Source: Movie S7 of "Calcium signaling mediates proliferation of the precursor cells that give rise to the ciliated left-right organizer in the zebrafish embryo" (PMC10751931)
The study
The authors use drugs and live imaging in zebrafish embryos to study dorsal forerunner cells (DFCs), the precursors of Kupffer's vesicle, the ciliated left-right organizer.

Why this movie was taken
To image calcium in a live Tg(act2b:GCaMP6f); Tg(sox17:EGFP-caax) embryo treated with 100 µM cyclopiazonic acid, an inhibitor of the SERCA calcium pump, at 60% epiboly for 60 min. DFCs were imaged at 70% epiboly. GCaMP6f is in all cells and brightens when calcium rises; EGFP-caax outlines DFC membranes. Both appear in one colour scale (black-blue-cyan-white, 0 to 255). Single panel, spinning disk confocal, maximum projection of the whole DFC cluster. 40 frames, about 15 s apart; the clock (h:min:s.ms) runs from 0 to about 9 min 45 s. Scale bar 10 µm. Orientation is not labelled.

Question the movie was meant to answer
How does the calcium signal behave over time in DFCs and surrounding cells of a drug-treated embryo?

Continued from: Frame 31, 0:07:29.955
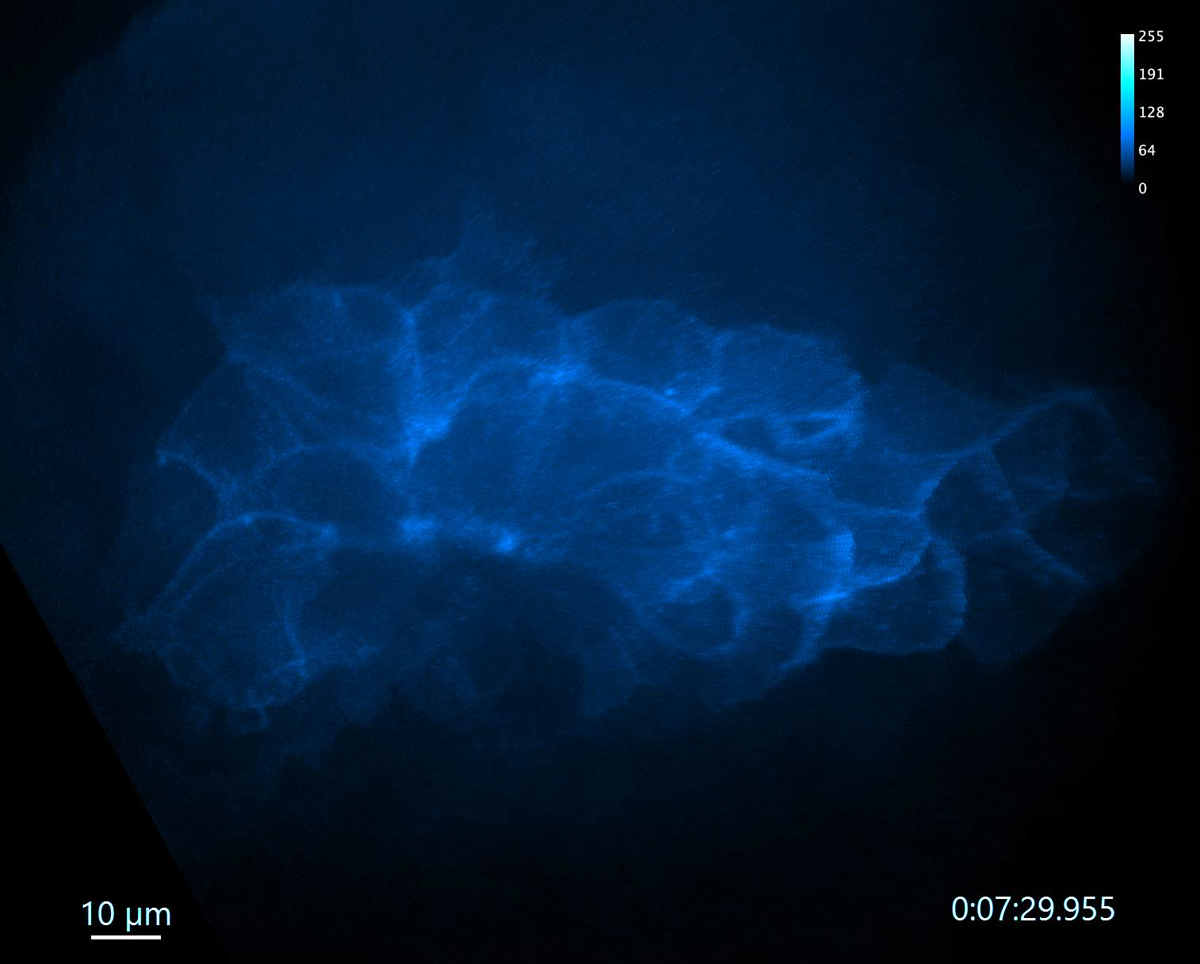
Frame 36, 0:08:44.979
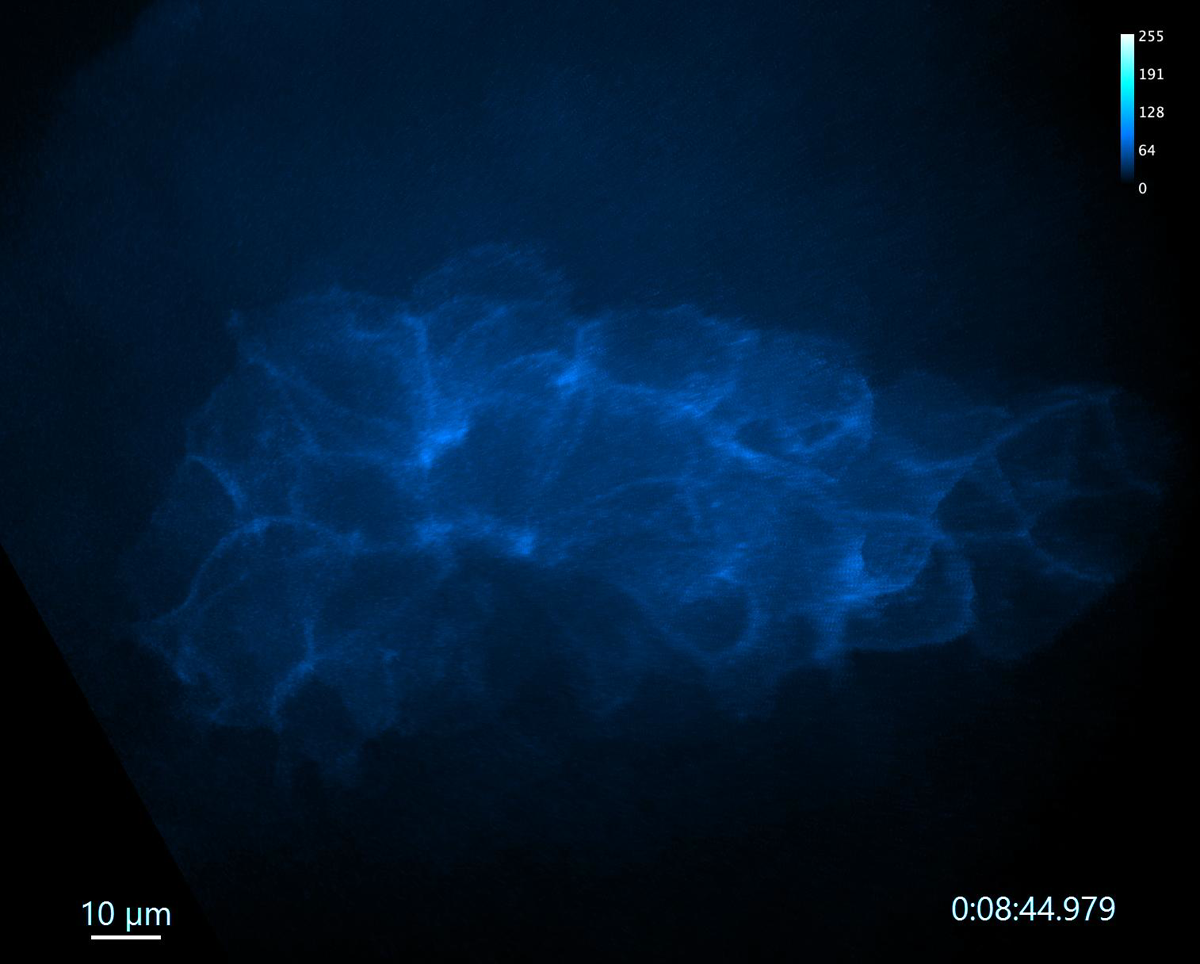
The DFCs and neighbouring blastoderm cells remain calcium-quiet: no cell flashes or recovers, and cytosol, EGFP-caax borders and neighbouring tissue go on dimming, by about 10-15% in this interval, probably mostly through bleaching. This extends the silence but adds no new evidence that SERCA block causes it.

The cluster continues to shorten. The end opposite the initially dim DFCs advances about 3-4 µm toward them, now including its formerly static yolk-side tip, and the core follows by about 2 µm. Junctions among the dim cells move only about 0.5 µm and their outermost tip hardly shifts. The speed falls steadily from one end to the other, so the cells are probably still compacting, although rotation of the curved embryo could foreshorten movement at the far end.

The edges still remodel. The jagged blastoderm-facing extension broadens into a rounded lobe by about 8:15 and keeps that form, probably as its cortex and actin reorganize. At the moving end, a yolk-facing lobe emerges and persists for roughly 45 s, while the membrane at its base becomes a branched border. The bright core junctions hold, so adhesion survives this reshaping.

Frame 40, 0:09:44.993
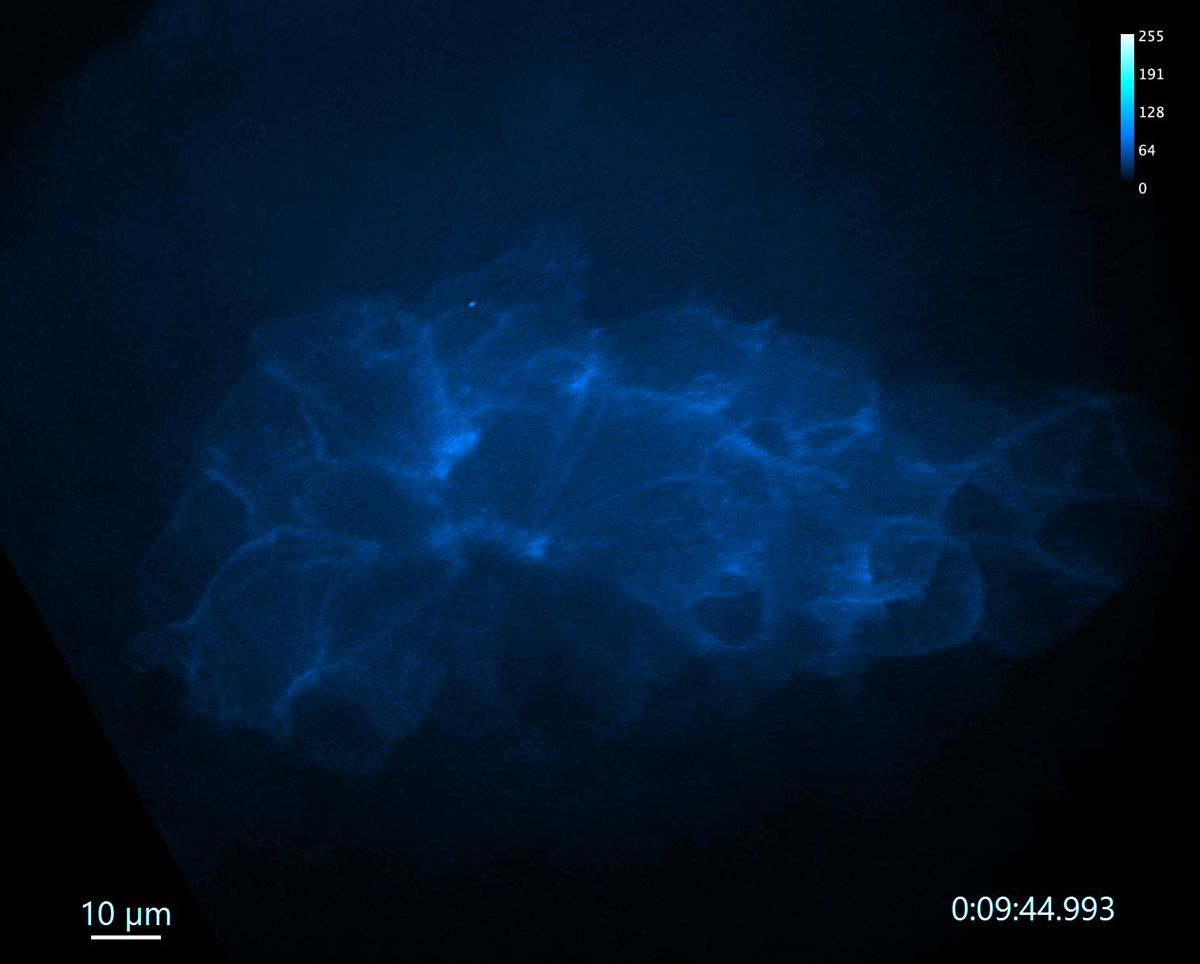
The DFCs and neighbouring blastoderm cells end the movie calcium-quiet: no cell recovers or flashes, and GCaMP6f signal slips by only about 7% over this last minute, along with the EGFP-caax borders. Isolated bright specks are too small to be cell transients, and they also appear over the yolk, so they are probably noise. The quiet is consistent with depleted stores, but the resting level and SERCA's role remain unproven without a control.

Motion slows but still differs along the cluster. The core and the end opposite the dim cells move about 1.5-2 µm toward the dim cells, which themselves shift by only about 0.6 µm, with their outermost tip almost still. Slight shortening therefore continues, through compaction or foreshortening on the curved embryo, rather than uniform drift.

The edges stay active. The blastoderm-facing lobe extends about 3 µm further and turns angular, so its rounded form was temporary. A small lobe sits at the trailing tip, and a nearby yolk-facing edge rounds out, probably through local actin remodelling or blebbing. Bright core junctions persist, joined by clearer paired membrane strands, so adhesion holds.

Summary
DFCs keep cytosolic calcium low using ER SERCA pumps and plasma-membrane export, and filled ER stores can support transients. At 0:00 the cluster's core and, more weakly, the neighbouring blastoderm have bright cell interiors, while a few DFCs at one end are dim inside. Cytosolic calcium then probably falls: core and blastoderm signal drops about 30% by 1:15 and 40-50% by 2:30, revealing EGFP-caax borders that the bright cytosol had masked. No single cell flashes at any time. The later dimming is slow, never reaches a true plateau and affects borders in proportion, so bleaching probably explains much of it. One field-wide brightening of about 9% crosses from 6:15 to 7:00; it is similar in core, borders and neighbouring tissue and also lifts the yolk-side background, so a change of illumination is more likely than a calcium wave.

The DFCs remain mechanically active and joined. Yolk-facing lobes appear and withdraw within tens of seconds, and a blastoderm-facing extension changes shape repeatedly. From about 1:15 to the end the cluster moves toward its dim end, and until about 5:00 also several micrometres yolkward. The core always moves faster than the dim cells, so the cluster shortens, through compaction or foreshortening on the curved embryo.

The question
The DFCs and surrounding cells show one high state that decays, followed by a quiet state, rather than repeated transients. Frames from 0:00 to 2:30 show the fall; 5:00, 7:30 and 9:45 show the quiet. The study's DMSO movie, at the same sampling, shows repeated single-cell flashes, some more than doubling local signal, and keeps about 95% of its mean signal. The thapsigargin movie, like this one, starts bright, falls to about 40% and shows no flash. Together they support loss of store-fed transients by SERCA block, though each condition is one embryo and equal imaging settings are not shown. The opening elevation could be a raised baseline, influx or residual release. Its onset was missed, and because the fall starts with imaging in both drug movies, faster bleaching of calcium-bound GCaMP6f may contribute. The drug is not proven by the frames, flashes shorter than 15 s could be missed, and EGFP and bleaching prevent measurement of resting calcium.

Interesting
1. Some end DFCs stay dim while adjacent cells are bright at 0:00. They may be weakly coupled by gap junctions, respond differently, or have recovered earlier; lower GCaMP6f expression, less cell overlap or their place at the edge of the imaged tissue could also explain it. Confidence: moderate for the difference, low for the cause. Test: a red membrane marker, a calcium-insensitive cytosolic reference, and dye-coupling or connexin perturbation.

2. Edges form and withdraw lobes without visible calcium flashes. Local actomyosin may drive protrusions or blebs independently of cell-wide transients. In other work, DFCs make and withdraw lamellar, bleb-like and filopodial protrusions (PMC4958335), mostly at lateral and animal edges rather than the vegetal front (PMC8460252), so the yolk-facing lobes here deserve comparison with controls. Confidence: high for remodelling, moderate for independence. Test: image F-actin and myosin with faster calcium imaging, then inhibit Rho kinase or Arp2/3.

3. Membrane strands converge on bright core junctions that persist as the cluster shortens. These may be load-bearing apical attachments; in other studies, DFCs keep focal ZO-1- and F-actin-rich contacts with the enveloping layer and yolk syncytial layer, through which they are dragged vegetally (PMC8460252). Confidence: low, because projection can superimpose membranes. Test: three-dimensional imaging with ZO-1, then laser-cut the strands and measure recoil.

